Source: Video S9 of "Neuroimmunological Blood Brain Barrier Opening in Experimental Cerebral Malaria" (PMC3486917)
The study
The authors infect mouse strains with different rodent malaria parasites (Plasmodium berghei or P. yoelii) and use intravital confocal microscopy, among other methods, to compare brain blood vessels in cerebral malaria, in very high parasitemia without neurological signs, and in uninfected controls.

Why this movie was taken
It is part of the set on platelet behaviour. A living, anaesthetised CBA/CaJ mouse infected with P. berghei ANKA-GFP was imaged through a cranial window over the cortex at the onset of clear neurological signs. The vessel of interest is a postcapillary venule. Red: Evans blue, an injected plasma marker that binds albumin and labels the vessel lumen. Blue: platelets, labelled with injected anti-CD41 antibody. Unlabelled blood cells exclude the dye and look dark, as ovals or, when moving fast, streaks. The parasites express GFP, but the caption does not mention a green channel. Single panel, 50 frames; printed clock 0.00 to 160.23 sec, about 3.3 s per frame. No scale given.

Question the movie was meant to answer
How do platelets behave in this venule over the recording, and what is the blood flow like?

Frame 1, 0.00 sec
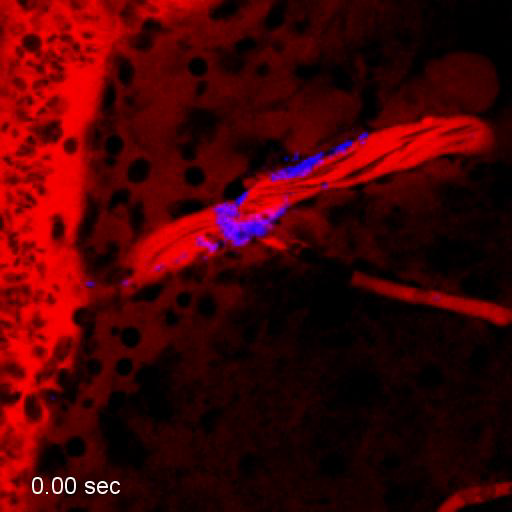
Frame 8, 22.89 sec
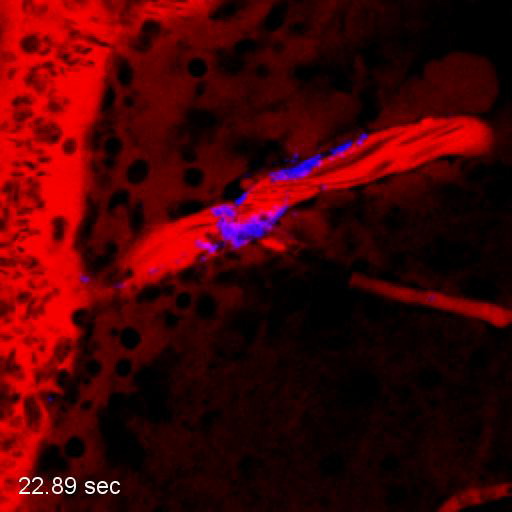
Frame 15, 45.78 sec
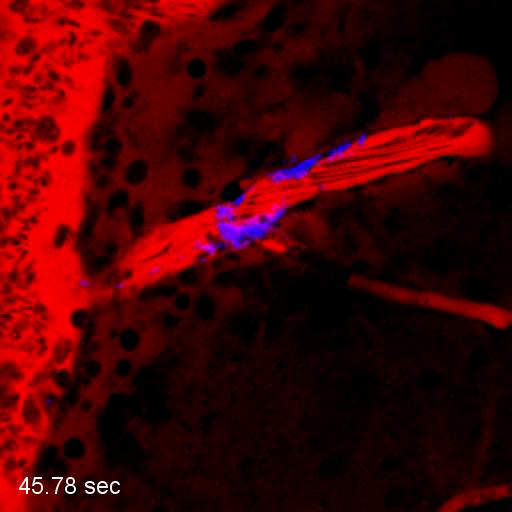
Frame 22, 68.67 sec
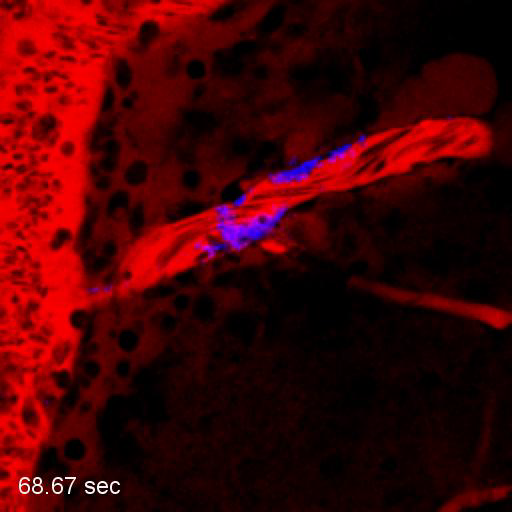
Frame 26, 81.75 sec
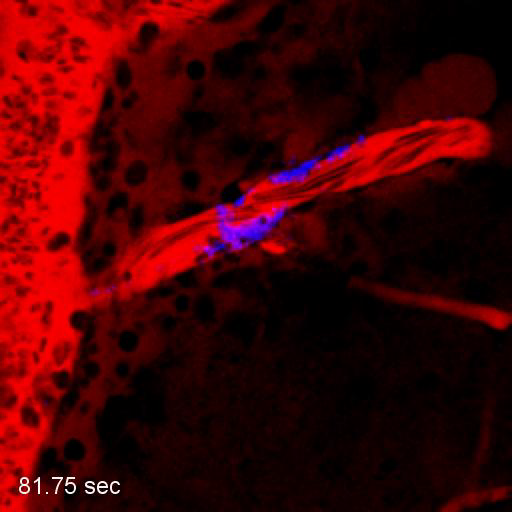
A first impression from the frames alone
The lumen-facing platelet arm is lost while a wall-bound core stays. Frames: at 0 s the arm nearly spans the lumen. It fades gradually (notes: about 70% of its CD41 signal is lost) while the patch does not dim, and blood-cell streaks come to cross its place. Established elsewhere: haemostatic plugs can have a stable core and a loosely bound shell. Inference: weakly bonded platelets facing the flow are sheared off, which would keep the venule open. Selective loss argues against fading of the label, but focus drift remains a rival.

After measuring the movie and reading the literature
Platelet arm probably fades because the focus drifts
In one recording of a malaria-infected mouse's brain vein, a finger of platelets seems to be washed off a clot, but it most likely slid largely out of the microscope's thin focal plane, because the tissue and vessels around it change depth at the same time.

In a mouse with experimental cerebral malaria, platelets cling to the wall of a small brain vein, and at the start one arm of the clump reaches across the channel. The first reader saw the arm fade while the rest stayed and proposed that flow strips off loosely held platelets. This is one arm in one movie, and the deciding test, a z-stack of this deposit, does not exist.

The fade is real: the arm's platelet signal falls 59% over 160 s while the core is steady (172 to 165). Bleaching, misalignment and repeated frames do not explain it.

Whether platelets were lost is another matter, because the imaged plane is moving in depth. A capillary at right sinks out of view from one end, another appears at lower right, and the vein's mouth fills in. Even after sideways alignment, still tissue comes to resemble its start less (correlation 0.78-0.90 in three of three areas), whereas Video S10 stays at 0.98 in two of two. Platelet shedding cannot do this. Wall-attached signal also vanishes in some places and appears in others, so the change is not confined to platelets facing the flow.

Two controls bear on this. In Video S11, a z-stack of another venule, 2.5 um of depth alone drops some arm-sized regions to the arm's level while others hold in 8 of 15 plane pairs, and in 10 of 15 at 3 um. Depth is therefore sufficient, though a given patch usually fades less. Removing the arm from its tip by simulation would move the tip 11 rows; the real tip stays.

Some measurements go against a pure focus effect. The arm does not fade evenly: its right side goes most, and it narrows by about a third in the first 80 s, which one-sided stripping or a slanted arm in moving focus would both give. The fast fluctuations of arm and focus markers agree only weakly (r about 0.3). In S10, with steady focus, platelets truly shift and lower the signal in fixed boxes, yet none of seven clusters falls to the arm's level once followed (lowest 0.57).

The authors call the cluster stationary with preserved flow and show it in Fig 10B, arm present; neither fade nor drift is mentioned. That depth shifts mislead in intravital movies is known (PMC7187339).

Seen: a fading arm and a moving focal plane. Inferred: that the second causes most of the first (about 82%). Untested: any shearing, and any role in keeping the vein open.

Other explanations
1. Flow strips lumen-facing platelets while a wall-bound core stays (first reader): about 8% as the main cause, more as a minor contributor. For: the steady core beside a fading arm; the arm's right side narrows by about a third early on, as one-sided stripping could do, though a slanted arm moving through focus would do the same; flow direction was not measured. Against: tip stays, wall signal both goes and comes, and the field shifts in depth. At 3.3 s per frame emboli could be missed.
2. Real rearrangement of platelets (shift, compaction): about 8%. For: in S10, with steady focus, platelets do move by several pixels and fixed-box signal drops (89 to 12), so dimming in a fixed box need not be focus; in S9 patch blue including the arm is 0.88 of start with gains at the lower edge. Against: arm centroid and tip hold.
3. Bleaching, label loss or lateral misregistration: about 2% together; core steady and fade survives registration.

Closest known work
Nearest opened: PMC7187339 (review, keyword passages): small axial movements in intravital movies create false positives that must be considered; same kind of artefact, and nothing general is left as new beyond this one instance. PMC3486917 (source, opened): same field, calls the cluster stationary, does not mention the fade. PMC4256476 (same group, keyword passages): platelet marginalization in ECM; the passages returned describe no platelet detachment. PMC8745592 (abstract only, not opened): core and shell stability of arterial-type thrombi on collagen or plaque at high shear; differs in vessel, disease and method. PMC8619398 (abstract only, not opened): a P2Y12 blocker dissolves preformed thrombi; drug-driven.

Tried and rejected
Bleaching (core steady); misregistration; duplicated frames (none); saturation (about 30-180 blue pixels at or above 250 per frame; core mean 172). Detrended co-fluctuation with focus markers: about 0.3, too weak. A box on the lower-right capillary was misplaced (14 to 16); that capillary is cited by eye only. First pixel count included the clock and was redone. First outline measure took in the wall strip (area 274 to 85) and was redone without it. S10 as a repeat of the artefact: withdrawn, its focus is steady. Free-shift search on the S9 arm reaches into the core, so it is not used.

